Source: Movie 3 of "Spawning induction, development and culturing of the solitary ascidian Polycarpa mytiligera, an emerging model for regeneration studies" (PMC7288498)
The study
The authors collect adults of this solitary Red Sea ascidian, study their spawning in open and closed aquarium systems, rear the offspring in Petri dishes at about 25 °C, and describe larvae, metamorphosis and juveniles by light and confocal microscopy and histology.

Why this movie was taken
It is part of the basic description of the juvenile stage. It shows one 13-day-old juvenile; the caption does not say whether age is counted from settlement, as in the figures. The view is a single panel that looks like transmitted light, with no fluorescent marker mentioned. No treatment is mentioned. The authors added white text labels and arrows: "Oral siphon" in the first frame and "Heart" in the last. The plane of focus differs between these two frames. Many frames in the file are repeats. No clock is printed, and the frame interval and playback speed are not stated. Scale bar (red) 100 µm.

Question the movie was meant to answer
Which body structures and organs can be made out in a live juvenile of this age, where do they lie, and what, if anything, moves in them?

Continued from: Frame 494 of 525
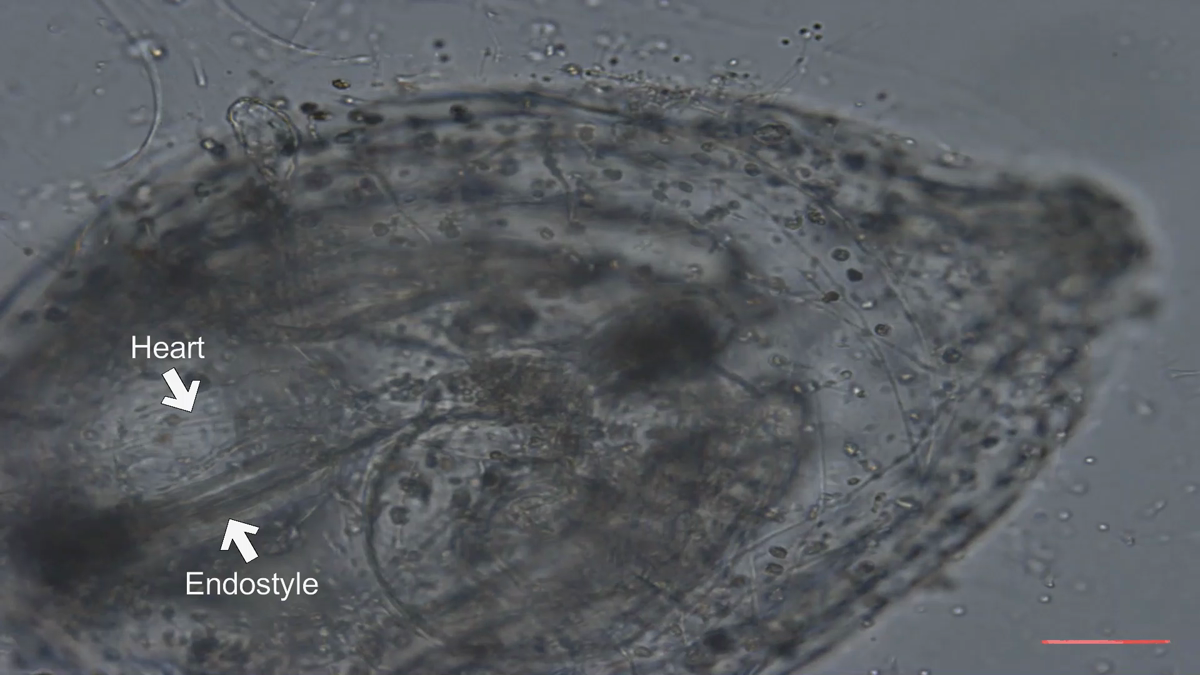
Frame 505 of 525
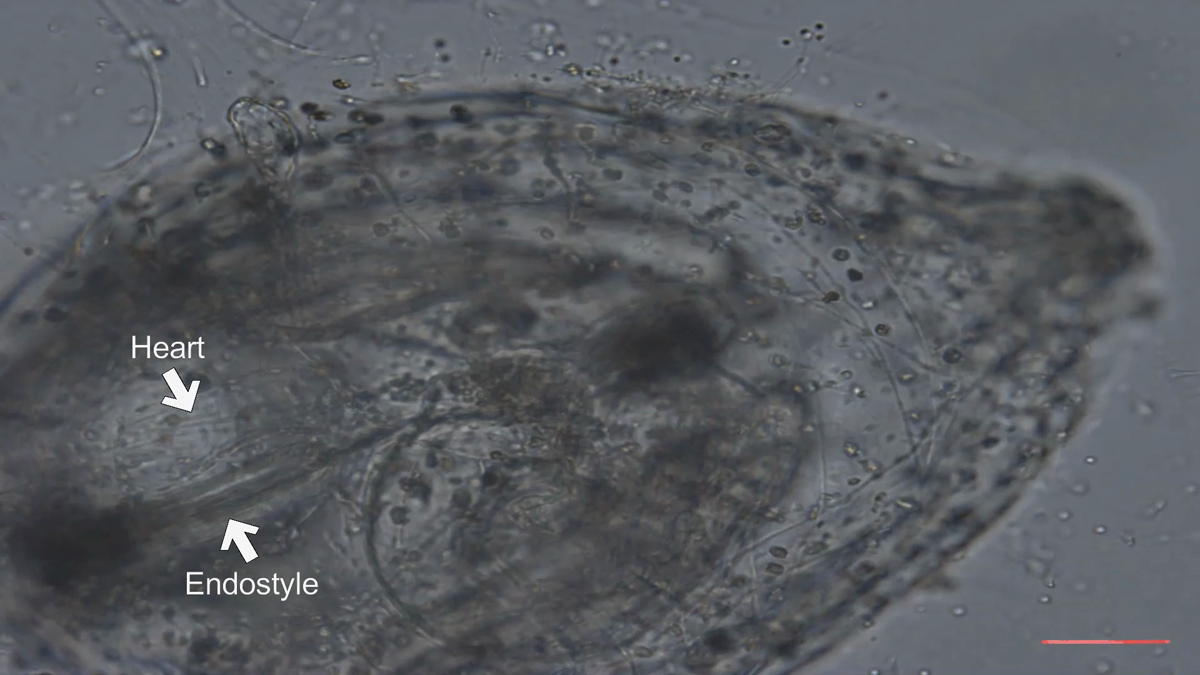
The juvenile's heart is mostly between beats here. The last pulse fades at the end beside the endostyle's blunt tip by about 498–501, and the labelled area then stays smooth, its parallel lines holding their places. At the very end a faint change reappears at the opposite end, near the oral siphon, where the earlier beats began. This pause belongs to the rhythm already seen, in which each squeeze runs the length of the visible heart before the next starts. Only three different pictures fall in this interval, so small flickers of contrast between other frames are not extra beats.

Cells in the body wall and in the curved compartment keep their places and sharpness. No blood cells are seen streaming outside the heart, so the stationary cells may lie outside the main flow or in tissue. The atrial siphon keeps its profile, so there is no squirt.

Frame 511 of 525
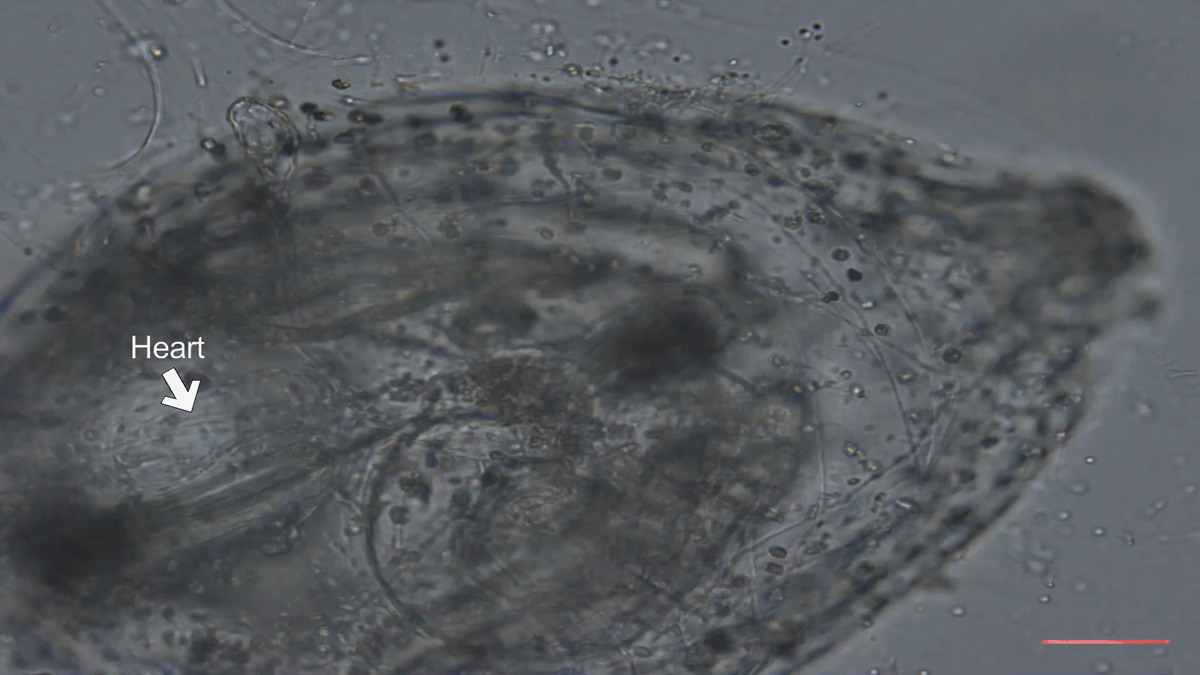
The juvenile's heart begins another beat as the movie ends. Small folds and bright creases gather at the end of the labelled area near the oral siphon, the same starting place as the earlier pulses, while the far end beside the endostyle's blunt tip stays smooth. Their travel is not shown, because no new picture follows frame 511, so this beat is recognised from its place and from the sequence before it. The start comes about one beat interval after the last, so the rhythm is still holding and the direction has not reversed.

The pale area's rounded edge stays put while fine lines continue past it toward the atrial siphon, beside the endostyle. This again fits the out-of-focus siphon opening overhead, with the heart tube extending beyond it. The curved lines beside the endostyle would then suit muscle cells in the tube wall, though pharyngeal tissue is possible.

With its label gone, the endostyle keeps its course and shows no mucus transport. No blood cells stream in the body wall or the curved compartment, and no squirt occurs.

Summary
The juvenile is a compact filter feeder whose organs are mostly in place and whose heart is beating. In ascidians generally, cilia in the gill slits draw water in through the oral siphon and out through the atrial siphon, endostyle mucus traps food, and a tubular heart moves blood. Frame numbers are the only times available, and the order of organs follows focus descending through one animal, not development.

The oral siphon is open at frame 91. By 186–219 its ring of at least five simple tentacles is sharp, and the neural complex is placed behind it. A peripharyngeal band probably meets that complex at 259. Two protostigmata flank it at 310–361, and the atrial siphon's muscle-like strands converge at 357. The endostyle and labelled heart come into view at 440–442, and deeper body-wall cells and a curved compartment at 493–511.

The heart's pulse shows first as a faint shadow crossing the siphon lumen (235–248, 274–283), then more plainly at 317–334, 360–381 and 403–433. With the heart nearer focus, bands of folds and rounded profiles run along it at 442–467 and 471–501, and another starts at 505–511. All travel from the end near the oral siphon toward the endostyle's blunt end. No siphon contraction, ciliary beat or blood flow outside the heart was seen.

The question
The movie answers most of this. It shows the anatomy well: oral siphon (91), oral tentacles (189–219), neural complex between the siphons (219, 440), atrial siphon (314–357), paired protostigmata (361), heart (440) and endostyle (442). These identities rest on the authors' labels. The heart lies beside the endostyle; its wall is not outlined, and the pale disc around the label is probably the blurred siphon opening. The gut is not identified with confidence, although the curved compartment could be part of it.

What moves is the heart. Its pulses recur about every 35–50 frames, always in one direction, along a path of roughly 110–130 µm, while tentacles, slits, siphons and wall cells stay put. Each picture is held for four or five frames and no clock is given, so neither beat rate nor wave speed can be stated, and cilia could beat unseen.

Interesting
1. The heart sends successive pulses the same way and never reverses in this clip (235–511). Ascidian hearts can reverse (PMC5023151), so the clip may fall within one phase, or reversal may be rare at this age. I am confident of the direction where the heart is near focus, less so for the early shadows. Recording the heart at fixed focus with a clock for many minutes would give rate, speed and reversals.

2. The clearer protostigma runs at least 300 µm with no obvious partitions (361, 421). The gill may still be before subdivision at this age. I am moderately confident, since thin bridges at other depths could be missed. Daily confocal stacks of the same stage, stained for cilia and cell borders, would show when and where slits divide.

3. Fine hairs project from the outer surface (357), and a rounded, outlined body about 50 µm long appears at its edge (511). The hairs could be tunic projections or filamentous microbes; the body could be a tunic outgrowth or an attached organism. I can't choose between these. Electron microscopy, cellulose and DNA stains, and bacterial in situ hybridization would separate them.

